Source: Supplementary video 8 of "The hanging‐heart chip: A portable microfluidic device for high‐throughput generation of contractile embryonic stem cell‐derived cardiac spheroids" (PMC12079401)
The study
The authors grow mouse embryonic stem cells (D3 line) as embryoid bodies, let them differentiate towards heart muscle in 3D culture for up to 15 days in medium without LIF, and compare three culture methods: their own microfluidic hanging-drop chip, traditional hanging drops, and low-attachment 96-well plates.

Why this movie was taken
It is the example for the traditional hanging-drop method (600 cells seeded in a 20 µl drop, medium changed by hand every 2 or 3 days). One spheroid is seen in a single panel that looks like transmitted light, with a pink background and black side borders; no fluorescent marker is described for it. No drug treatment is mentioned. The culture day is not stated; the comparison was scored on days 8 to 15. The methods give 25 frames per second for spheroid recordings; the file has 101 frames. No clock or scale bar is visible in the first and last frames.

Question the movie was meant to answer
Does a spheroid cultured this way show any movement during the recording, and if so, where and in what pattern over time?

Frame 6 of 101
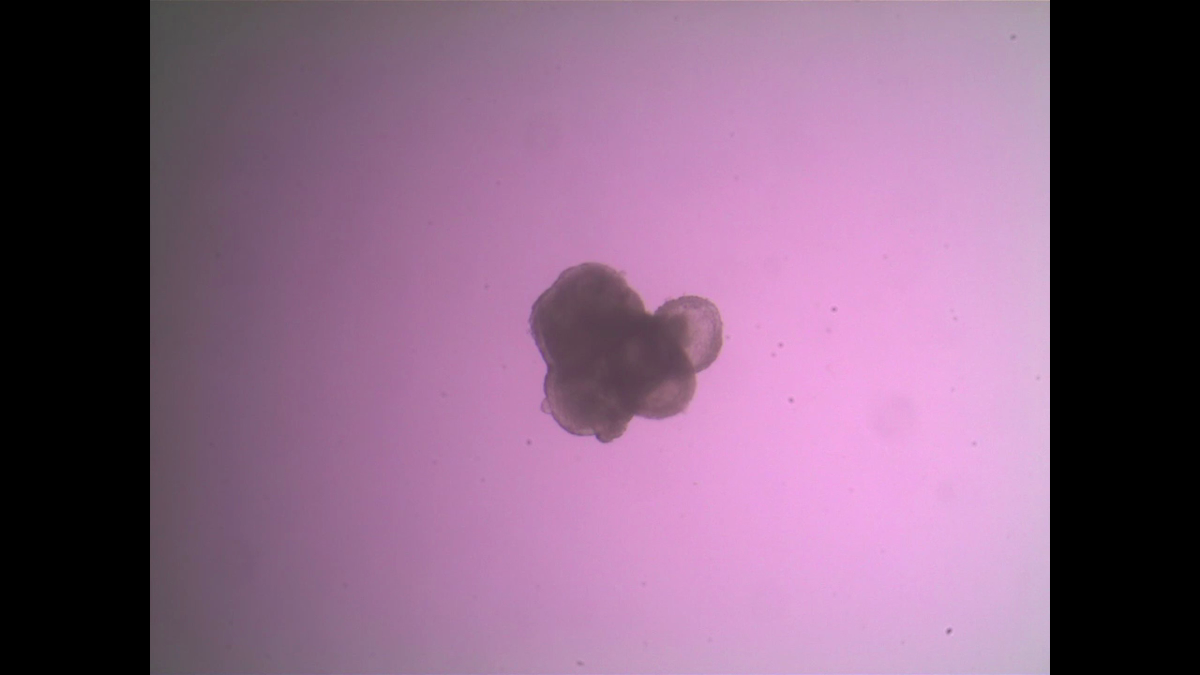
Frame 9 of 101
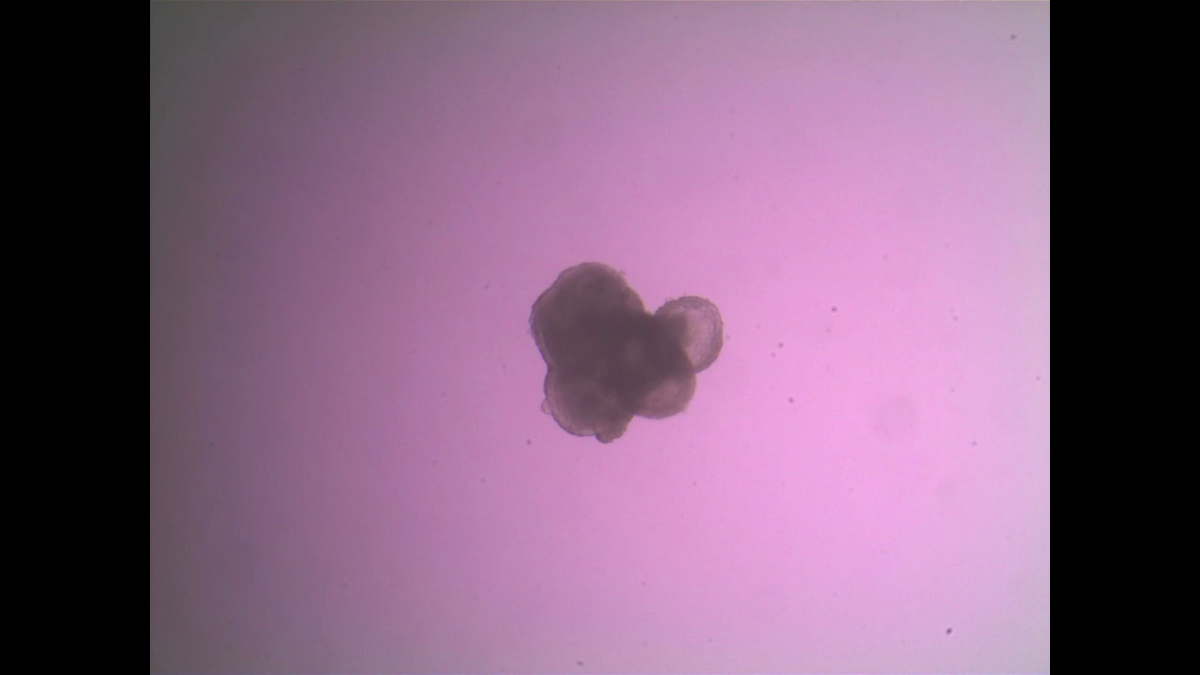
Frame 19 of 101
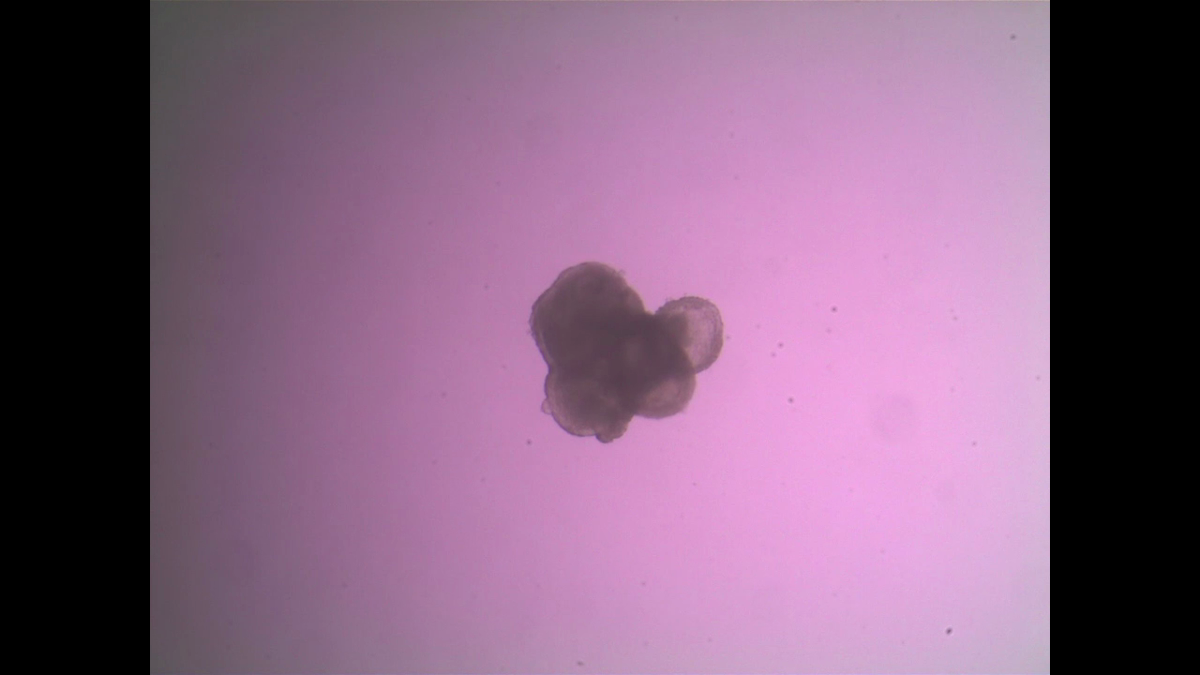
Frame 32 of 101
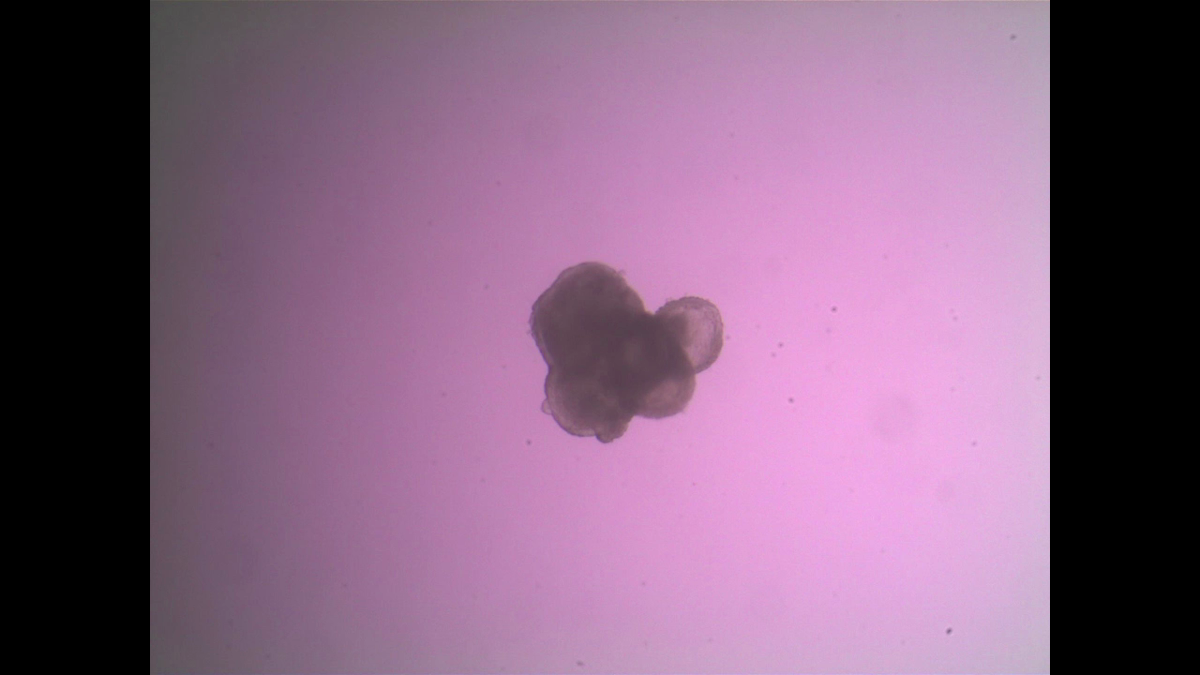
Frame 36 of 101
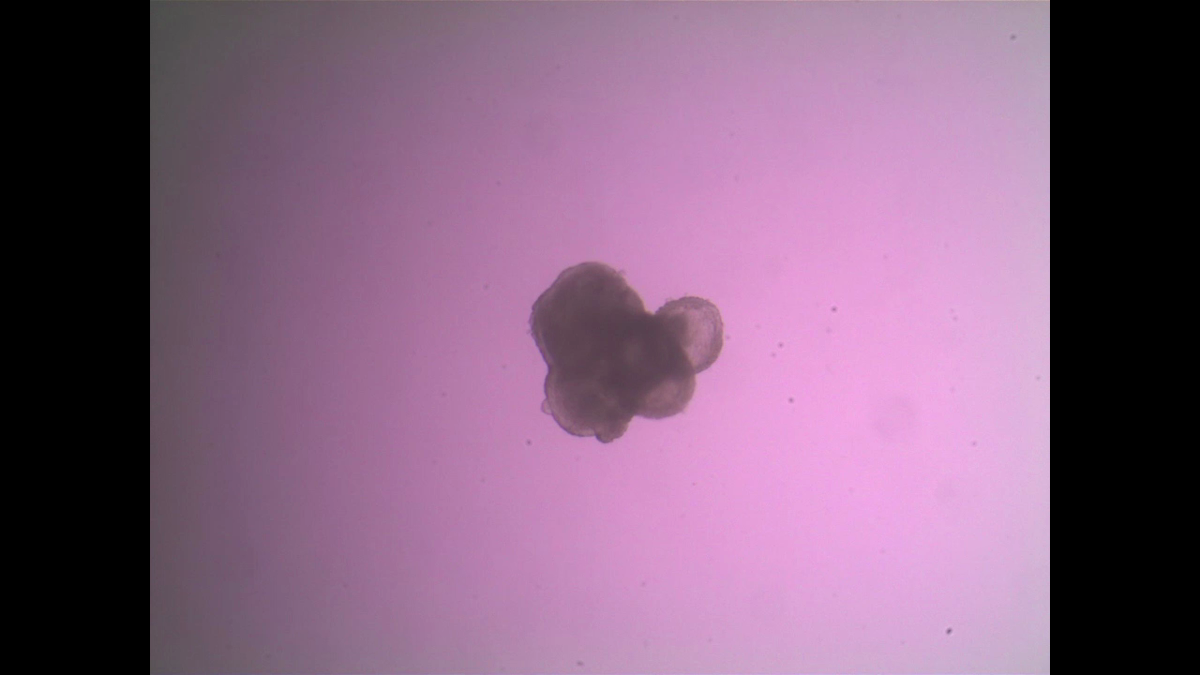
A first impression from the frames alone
Slow reversible shortening of about two seconds per cycle instead of a brisk cardiac twitch. The earlier tracking in the notes follows the waist as it narrows by about 1.1%, reopens to its starting width, then narrows by about 1.6%, with peaks about 2.5 s apart at the stated 25 frames per second. The change is barely visible by eye in the contact sheets. Cardiomyocytes usually shorten and relax within a few hundred milliseconds, so a build of most of a second and a longer release is unexplained. Possible causes are immature calcium removal, poorly synchronised groups of cells, cooling, a damped mechanical readout of a small buried focus, or slow contraction by smooth-muscle-like or other actomyosin tissue. If it is real, counting beats by eye would miss it, and this body could be scored as non-beating.

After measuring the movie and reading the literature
Slow squeezing and fast flicker in one spheroid
In the one hanging-drop movie, a mouse stem-cell spheroid labelled as beating shows a real, roughly 1% slow narrowing and reopening at one cleft, but a fast frame-by-frame motion runs alongside it and the movie clock is doubtful, so "about two seconds per cycle instead of a twitch" cannot be trusted.

In the one hanging-drop spheroid filmed, a cleft slowly moves inward and out again. The waist narrows by 0.99%, returns to within 0.11% of its starting width, narrows by 1.43% and begins to reopen. The cleft travels about 2.7 pixels in the second cycle while the sharpest specks stay within 0.08 pixel. In-plane drift, rotation and stretch do not explain it. The first reader's observation stands, with limits: about 1.7 cycles exist, the movement is mostly one-sided, rows just above the narrowest place hardly narrow, and one rise contains a compression step.

"Instead of a brisk cardiac twitch" does not stand. In six bursts, parts of the same body flip between two positions on alternate frames, while dust and background do not. All five gaps between bursts are odd, as expected for a regular twitch sampled about every second frame. I infer undersampled beating. Against this, a single sinusoid explains only 42%, one burst is weak and two begin at probable keyframes. The fast and slow patterns overlap partly (cosine 0.46).

The clock is the other weak point. In sister movie s003 each twitch fills one frame; in s002, whose beat rate roughly agrees with the plotted traces, it spans more than three. Thinning s002 about five-fold reproduces s003. The other pillarboxed movies gave no clean twitch width, so extending this to the main movie is inference from one case. If it holds, and the fast motion is a 1-3 Hz beat, the slow cycle lasts about 9-30 seconds.

The cause is untested. Slow contractile tissue such as smooth muscle leads at about 35%: embryonic mouse gut contracts a few times per minute and chick gut-muscle organoids every 13-20 seconds. Slow cardiac contraction, tone driven by beating, rocking of a lobed body and stroboscopic aliasing remain open. None of four other movies examined for slow motion repeats the cycle, and there is no second hanging-drop movie.

The paper titles this movie as beating, reports a beating ratio under 40% for the method, and shows no hanging-drop motion trace in Figure 4. Supplementary images in the Word file were not seen, only captions. The lesson is modest: this body shows two motions, and no duration should be quoted until the acquisition rate is confirmed. A minute-long timestamped recording with a calcium reporter and troponin/smooth-muscle-actin staining would settle it.

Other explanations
1) Slow cardiac contraction (immature calcium removal, unsynchronised foci, cooling, damped buried focus), about 20%. For: labelled as beating; Figure 4d shows patchy cTnT/ACTN2 in a hanging-drop body; fast and slow patterns overlap partly. Against: a fast motion is present too; with a stretched clock the cycle is too long for a twitch.
2) Change of tone driven by fast beating, about 15%. For: bursts accompany several slow rises and falls. Against: they occur in both directions, and the slow motion continues in frames 84-97 with almost no alternation.
3) Out-of-plane rocking of a lobed body or drop sway, about 15%. For: the cleft movement is one-sided and at rows 362-372 both edges shift the same way; a 3-D rotation can look non-affine. Against: rigid terms are small and width falls at rows 376-395.
4) Stroboscopic alias of a second beat near one per frame, about 8%. For: undersampling is likely. Against: needs locking within about 2% for more than 50 beats.
5) Compression creating the slow motion, under 5%. Against: 2.7 px at the cleft versus 0.08 px or less for sharp specks. It can distort timing.
The remainder is unassigned.

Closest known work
PMC11458798 (opened at matching passages), nearest in species and stage: mouse embryonic gut, calcium waves about 3-8 per minute, contractions 1.9 per minute in cultured E11.5 midgut. Same: slow spontaneous contraction of embryonic mouse tissue. Different: dissected gut with known muscle, many cycles.
PMC12373395 (opened at matching passages), nearest in form: chick hindgut muscle organoids contracting every 13.3-19.6 s, stopped by blebbistatin. Same: small sphere, slow repeats. Different: chick, identified cells, drug tested.
PMC8230544 (opened, no match for contraction words): budding cysts in mouse stem-cell embryoids; resembles the lobed shape only.
PMC10339090 (abstract only): contracting mouse ES embryoid bodies, cardiac areas.
ES-derived gut-like structures that contract slowly are a lead from memory; a check did not retrieve such a paper.
LEFT AS NEW: only that one hanging-drop embryoid body labelled as cardiac shows a slow local deformation alongside a fast one. The comparison of periods depends on an unconfirmed clock.

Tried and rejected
Camera drift, rigid in-plane motion, scaling and affine distortion rejected by fits and static dust. Projected area wanders by about 1% with illumination/codec changes and did not follow the waist, so it gives no support. Regional timing was compared for a travelling wave; scatter 19-41 makes it inconclusive. Folding s003 at one period was unconvincing (roughness 0.53), so no beat period is claimed; s008 did not fold. Codec as the whole cause of the alternation is not excluded: parity switches and coherent lobe displacement argue against it, two keyframe starts argue for some contribution. s007, chosen partly as a weakly beating contrast, drifts and its alternation is less reproducible (cosine 0.63), so it is not a clean negative. The first dense-grid script returned no numbers and was replaced by a check.

